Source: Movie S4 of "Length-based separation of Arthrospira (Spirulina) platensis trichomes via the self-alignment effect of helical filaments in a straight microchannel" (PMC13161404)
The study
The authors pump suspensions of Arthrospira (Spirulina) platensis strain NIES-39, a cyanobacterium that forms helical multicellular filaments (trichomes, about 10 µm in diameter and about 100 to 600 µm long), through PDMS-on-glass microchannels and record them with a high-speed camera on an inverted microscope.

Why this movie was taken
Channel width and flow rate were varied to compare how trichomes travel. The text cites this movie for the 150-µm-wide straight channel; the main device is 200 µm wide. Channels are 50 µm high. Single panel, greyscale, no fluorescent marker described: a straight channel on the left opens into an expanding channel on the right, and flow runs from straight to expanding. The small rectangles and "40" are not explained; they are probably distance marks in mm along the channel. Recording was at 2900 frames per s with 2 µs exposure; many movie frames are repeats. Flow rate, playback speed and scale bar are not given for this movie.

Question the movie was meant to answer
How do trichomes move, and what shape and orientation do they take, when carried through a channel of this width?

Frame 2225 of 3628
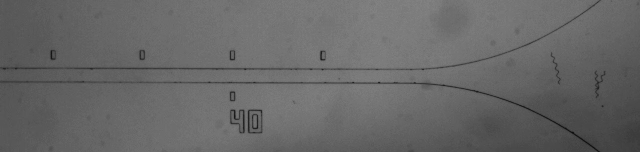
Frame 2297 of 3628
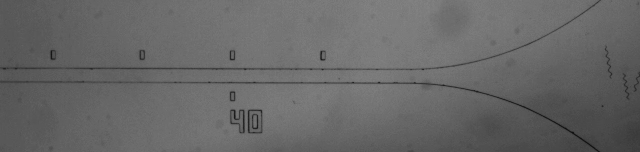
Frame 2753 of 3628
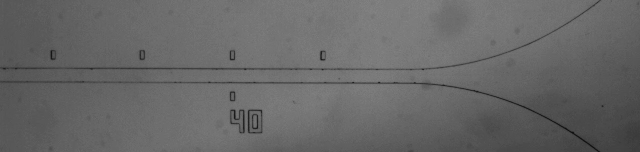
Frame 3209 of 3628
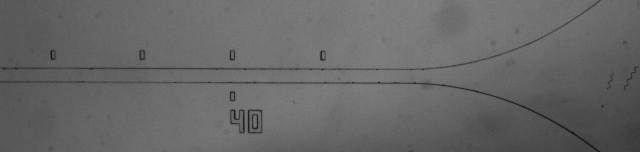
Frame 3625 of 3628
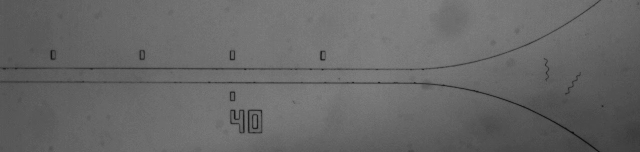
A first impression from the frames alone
Some folds close and reopen periodically while others stay locked, and height leaves little room for end-over-end rolling. Seen: these two folds go from chevron to narrow loop and back, about every 35 frames for the follower and 56 for the leader. Other folds (1569-1639) hold one shape for over 4 mm. The faster cycler is the shorter trichome after opening (about 245 against 275 µm), but that is only two. Inference: a fold over 100 µm long, made of a coil tens of µm wide, can hardly roll end over end in 50 µm, so the notes' floor-to-ceiling rolling needs qualification. Alternatives are twisting about the flow axis, the fold apex migrating along the filament, or each coiled arm turning like a screw in the shear. The last would couple helix chirality to the fold cycle and may be undescribed.

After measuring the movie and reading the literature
Folded Spirulina filaments pulse or lock in flow
In one movie, two of ten folded Spirulina filaments opened and closed rhythmically as they were carried along a narrow channel while four kept nearly one shape; the authors already report the pulsing as "oscillatory flow", and its cause remains untested.

Why these folds pulse is untested: channel height was not imaged, helix rotation could not be followed between samples, and there are no straight or opposite-handed filaments to compare. What follows separates what is seen from what is proposed.

A coiled Spirulina filament longer than the channel is wide can be folded into a hairpin by the faster flow at the centre. Of ten fold-like tracks in this movie, two complete at least one open-close cycle, four stay nearly the same, one flips once and stops, and three cannot be classed. The first reader's observation is right: the follower repeats every 35 movie frames for about two and a half cycles, the leader every 56, with one full cycle in view. One fold is unchanged over 4.3 mm. The leader measures 304-314 µm after opening, not 275, and steady folds of about 205-380 µm bracket both pulsing ones, so length alone is not the switch.

The source paper already reports the pulsing. It is Pattern F, "oscillatory flow", cited to this movie and drawn in Fig. 8a for two trichomes. Fig. 9a maps F and steady Pattern D together at Re 80. The text read gives no period and no cause for the cycle. The 200-µm movie shows no clean symmetric cycle in the tracks drawn.

The reader's doubt about end-over-end rolling holds. The fold is about 155 µm long in a 50-µm-high channel and the apex points downstream in 26 of 27 samples. Arm balance stays near one half in 16 of 16 open samples, against apex migration.

Turning of the filament about its own bent axis is my first choice, at about 45%. For it: the apex coil goes from ring to line in 3 of 4 closures, and in 4 of 4 closings the fold slows to 28-30 px per sample just after its widest stage, though the widest and narrowest stages move at about 34-38. Four of five steady or arrested folds move at the slow speed. Against it: the fourth closure lacks a clear edge-on apex, one steady fold moves fast (about 39), one track has the opposite speed trend, and within two steady folds wider is slower. Planar elastic folding (about 27%) therefore remains a serious rival. That slow folds lie off mid-height is inference.

Nothing here tests handedness. The nearest paper opened besides the source, on nanofilaments in reversing flow, has shape-changing and shape-keeping U filaments but at Re < 0.1. What is left as new is the timing, the waveform and the speed pattern in two trichomes.

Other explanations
1. Whole hairpin rolling end over end between floor and ceiling: about 5%. Against: fold about 155 µm long in a 50-µm height; apex downstream in 26 of 27 samples. A flip wholly between samples is not seen. Rolling of each segment about its own axis is not excluded.
2. Rigid twist of a flat fold about the flow axis: about 7%. For: constant length along the flow. Against: the open fold is about 120-130 µm wide and would not fit edge-on in 50 µm. Twist combined with closing is not excluded.
3. Apex migrating along the filament: about 4%. Against: arm balance 0.44-0.57 in 16 of 16 open samples, recurring matched shapes. Turns per arm were not counted one by one.
4. Planar elastic folding without axial rotation: about 27%. For: symmetric fast-slow waveform, and 3529 lacks a clear edge-on apex. Against: ring-to-line change of the apex in 3 of 4 closures, and different speeds at similar widths.
5. Chirality-dependent screw drift of each arm: about 10%. Untested; handedness cannot be read in these projections.
6. Artefact (repeats, splice, overlap): under 2%. The two trichomes are well separated, have different periods and move smoothly. Aliasing could alter the absolute period.

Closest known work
Nearest: PMC13161404 (source, opened). Same movie, same oscillation named and drawn, F and steady D mapped together. Left as new: period, waveform, speed within the cycle in two trichomes, one arrest.
PMC5687761 (hydrogel nanofilaments, opened, passages read): periodic coiling and uncoiling, and a U-shaped group that keeps its shape beside one that changes. Differs: the flow is reversed, Re < 0.1, not helical.
PMC10962939 (rope coiling of microfibers, opened, passages read): periodic coil formation under localised compression; no recurring hairpin.
PMC7351478 (chirality-induced bacterial rheotaxis) and PMC5945045 (stiffness of helical and straight A. platensis): search openings only, not opened. The first concerns motile bacteria, the second mechanics without channel flow.
The source's refs 37 (filament simulation) and 38 (actin), cited for Pattern D-like shapes, were not read, so a published cycle there cannot be excluded.

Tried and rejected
Apex migration: arm balance near half in 16 of 16 open samples. Length as the switch between pulsing and locking: lengths overlap, with only two cycling trichomes. Speed set simply by width: weak correlation in the two cyclers, though wider is slower within 2332 and 2913. Helix rolling of two wall-aligned trichomes as an independent clock: outline alternates almost every sample, peak 0.42-0.44 cycles/sample but only 0.11-0.21 of power in that bin of a padded spectrum, too near the sampling limit to give a rate. Wrong detection rows found nothing, corrected in a check. Frames between every 7th were not available.

